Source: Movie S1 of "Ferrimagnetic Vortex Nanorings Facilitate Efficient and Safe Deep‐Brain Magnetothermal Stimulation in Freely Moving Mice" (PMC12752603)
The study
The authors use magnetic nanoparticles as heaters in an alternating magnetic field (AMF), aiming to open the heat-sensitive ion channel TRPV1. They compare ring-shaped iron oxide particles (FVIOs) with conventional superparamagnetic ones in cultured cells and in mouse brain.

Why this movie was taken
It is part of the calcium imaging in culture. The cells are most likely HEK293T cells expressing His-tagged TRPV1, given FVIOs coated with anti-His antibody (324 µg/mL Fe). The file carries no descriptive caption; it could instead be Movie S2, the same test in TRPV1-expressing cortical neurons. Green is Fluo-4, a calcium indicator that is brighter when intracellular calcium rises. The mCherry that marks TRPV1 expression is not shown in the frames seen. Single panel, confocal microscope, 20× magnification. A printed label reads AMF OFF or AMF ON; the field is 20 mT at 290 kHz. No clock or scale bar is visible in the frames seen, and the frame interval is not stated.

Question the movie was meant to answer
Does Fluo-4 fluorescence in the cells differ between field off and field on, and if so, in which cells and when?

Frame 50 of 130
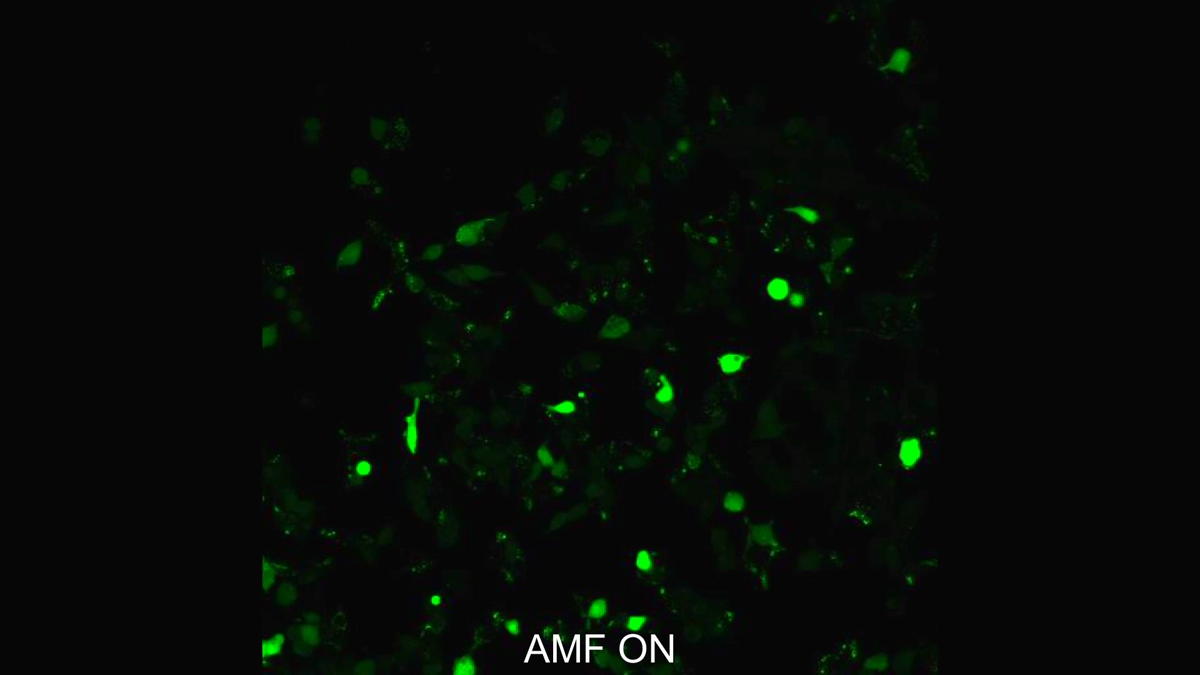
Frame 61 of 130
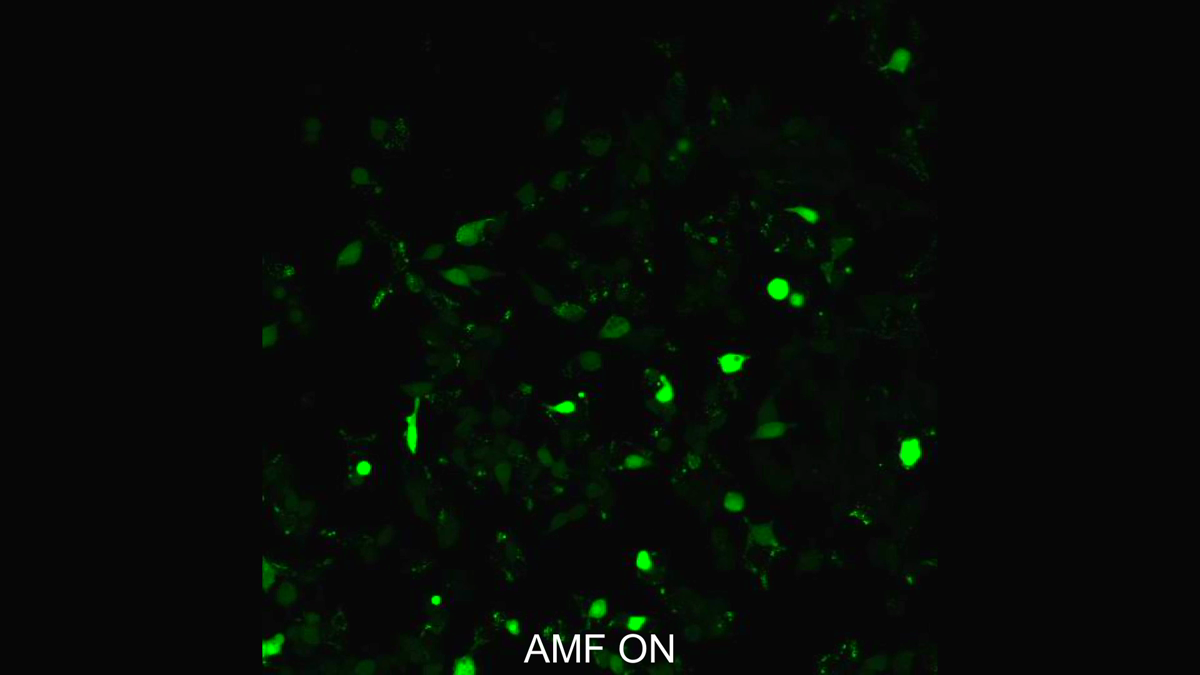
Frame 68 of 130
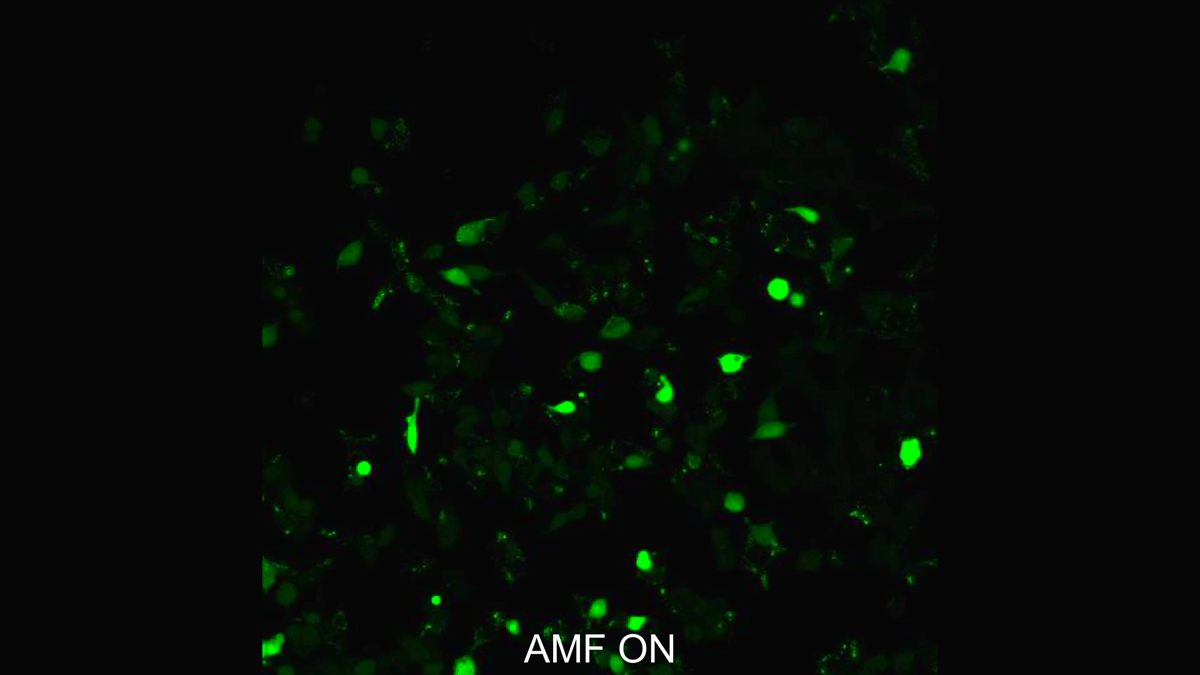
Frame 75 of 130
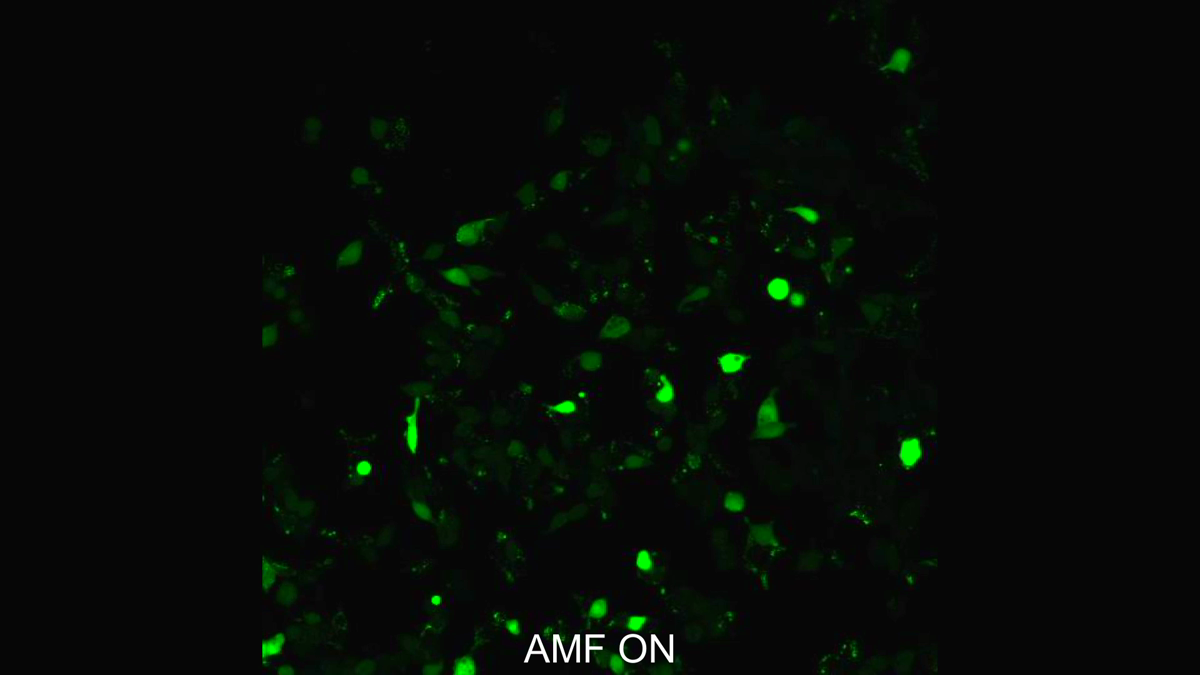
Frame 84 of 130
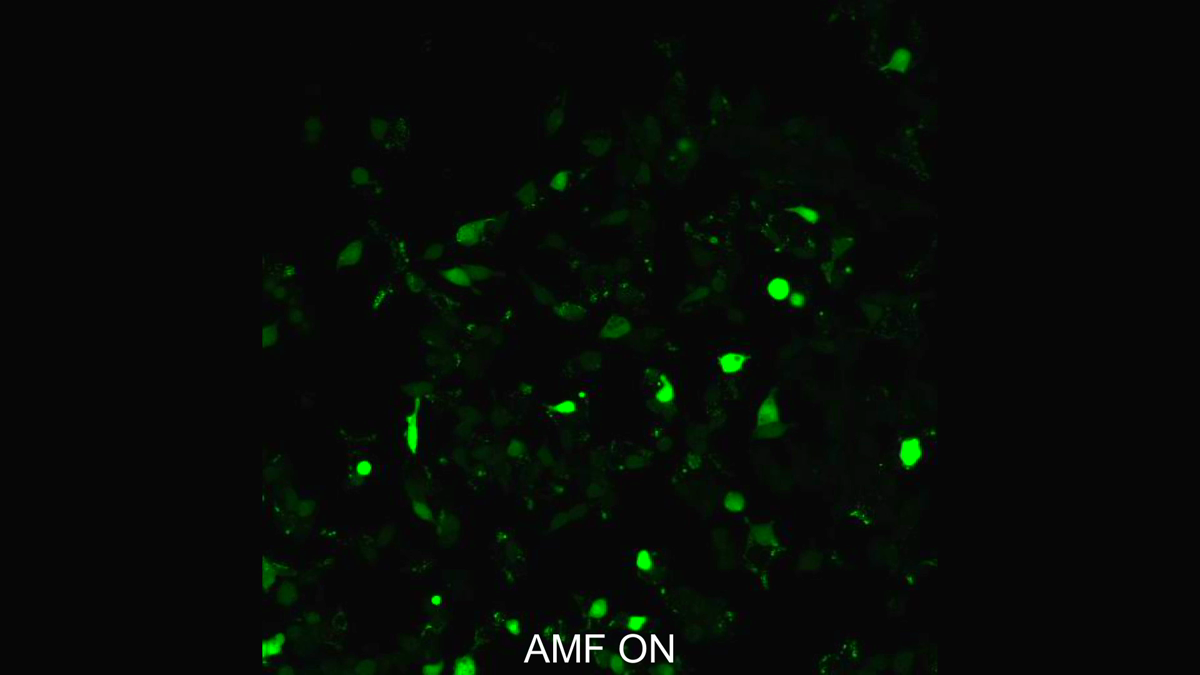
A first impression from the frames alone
The field period has more calcium onsets, but as delayed, scattered, one-cell-at-a-time transients with no step at switch-on. Seen: after the label changes at frame 37, dim cells brighten one by one. Clean newcomers without earlier activity appear only from about frames 59-61. Raised cells build to about twenty around frames 101-117 and then fall, with the field still on. Dim non-responders stay flat, so general brightening does not explain it. Established: a heat-gated channel beside a heated particle would be expected to respond with a consistent dependence on field onset, and any bulk warming would reach all cells. Inference: the field may raise the probability of discrete, cell-autonomous calcium events (slow warming, variable TRPV1 or particle load, sensitised ER release) rather than directly gating a sustained influx. Spontaneous drift in activity is the main alternative.

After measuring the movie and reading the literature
Heated cells flash one by one, not together
In one movie of one dish, about 47 spots matching single cells each gave a separate pulse of calcium signal, mostly well after the heating field was labelled on and usually fading while it stayed on, but a single off-to-on recording cannot show that the field caused them.

What cannot be settled comes first. This is one dish, with one change from field off to field on, and no control-culture movie. Whether the field caused the calcium events, and through TRPV1, is untested here.

What is seen is clear. Among 61 distinct samples, 47 of 235 regions, most of them single cells, give 50 calcium transients. After merging neighbouring regions, 5 begin with the field labelled off and 43 with it on (p = 0.003); for large events, 3 and 33 (p = 0.004). The detector gives only 1 event in 188 inverted traces; an earlier count of 11 was my indexing error.

There is no step at switch-on: 4 onsets in the last eight off samples, 3 in the first eight on samples. The rate rises around frames 50-59. Of 24 early enough events in the field period, 22 fall to half with the field still on. Regions in the raised state reach 22 at frame 114 and drop to 13 at frame 128. Two details of the first reading need correcting: large new onsets also occur at frames 38, 51 and 52, and non-responders are flat only in the median; 48 of 188 end more than 10% up, mainly very dim ones.

The paper plots the averaged form of this: delayed means that decline, with flat means in its controls. Its Fig. 2e responder crop appears by eye to be this field near frame 121, a late snapshot. Per-cell timing is not reported in what I read, including the full supplementary text; the supplementary images could not be displayed.

The ordinary explanation remains most likely: slow heating, unequal cells, responses that end by themselves. Several measurements speak against reading much into it. Off-period onsets were already becoming more frequent, nothing changes at the label, onset times within the field period do not differ significantly from uniform (p = 0.12), and onset is unrelated to baseline brightness. Spontaneous drift therefore keeps about 25%. The idea that the field raises the chance of discrete events cannot be separated from staggered direct gating with these data.

The nearest work I opened, on TRPV1 and membrane-bound heated particles, reports per-cell latencies, mostly under 5 s in neurons. What is left is a slow, staggered case in one dish. The deciding experiment is single-cell onset against TRPV1 and particle signal, over repeated field cycles, beside an equal-length field-off recording.

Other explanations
1. Spontaneous activity rising with time or laser exposure, about 25%. For: OFF events rise before the label, no change at the label, one step only. Against: paper's no-field mean is flat for 200 s (Fig. 2d), though a mean with unstated cell selection could hide a few asynchronous cells.
2. Field-raised probability of discrete, store-driven calcium spikes (the reader's view), about 10%. For: pulse shape, 3 of 47 ROIs with two events. Against: the other 44 fire once; Ca-free mean flat. The movie cannot separate it from the best guess.
3. Intercellular wave, about 3%. Neighbour synchrony not significant (p = 0.12); a weak trend with x (rho 0.32, p = 0.03, one of several tests) leaves some room.
4. Focus, drift or compression artefact, about 2%. Against: cell bodies brighten and dim independently, inverted control 1 of 188. The spread of end-to-baseline ratios in event-free ROIs shows that small changes are unreliable.

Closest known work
Nearest: PMC5779110 (opened), TRPV1 with membrane-bound heated particles. Same: per-cell latencies, calcium transient, heating rate set by particle density on the membrane. Differs: 87% of neuronal stimulations fire within the first 5 s. Left as new: staggered, mostly single pulses over a long field period in 47 ROIs of one presumed HEK293T dish.
PMC8479696 (opened): radiofrequency on ferritin-tagged TRPV4 in N2a cells; 25.6% and 33.4% respond, all-cell traces plotted; onset spread not found in passages read.
PMC10541561 (opened): ferritin-nanobody TRPV1; averages in passages read.
PMC12341962 (opened): HEK293 calcium oscillation model; background.
Others seen in search results only.

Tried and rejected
Neighbour synchrony (p = 0.12), onset vs y (p = 0.39), onset vs x (p = 0.03, uncorrected, not claimed), onset vs baseline (p = 0.14): a check. ON-onset uniformity KS p = 0.12: a check. First inverted control (11 of 188) had an indexing error; rerun gave 1 of 188. Neuron movie as replicate: drift and shared steps. Seconds not assigned: no clock. Fig. 2e match by eye only, no figure files in the sandbox. Supplement images not viewable.

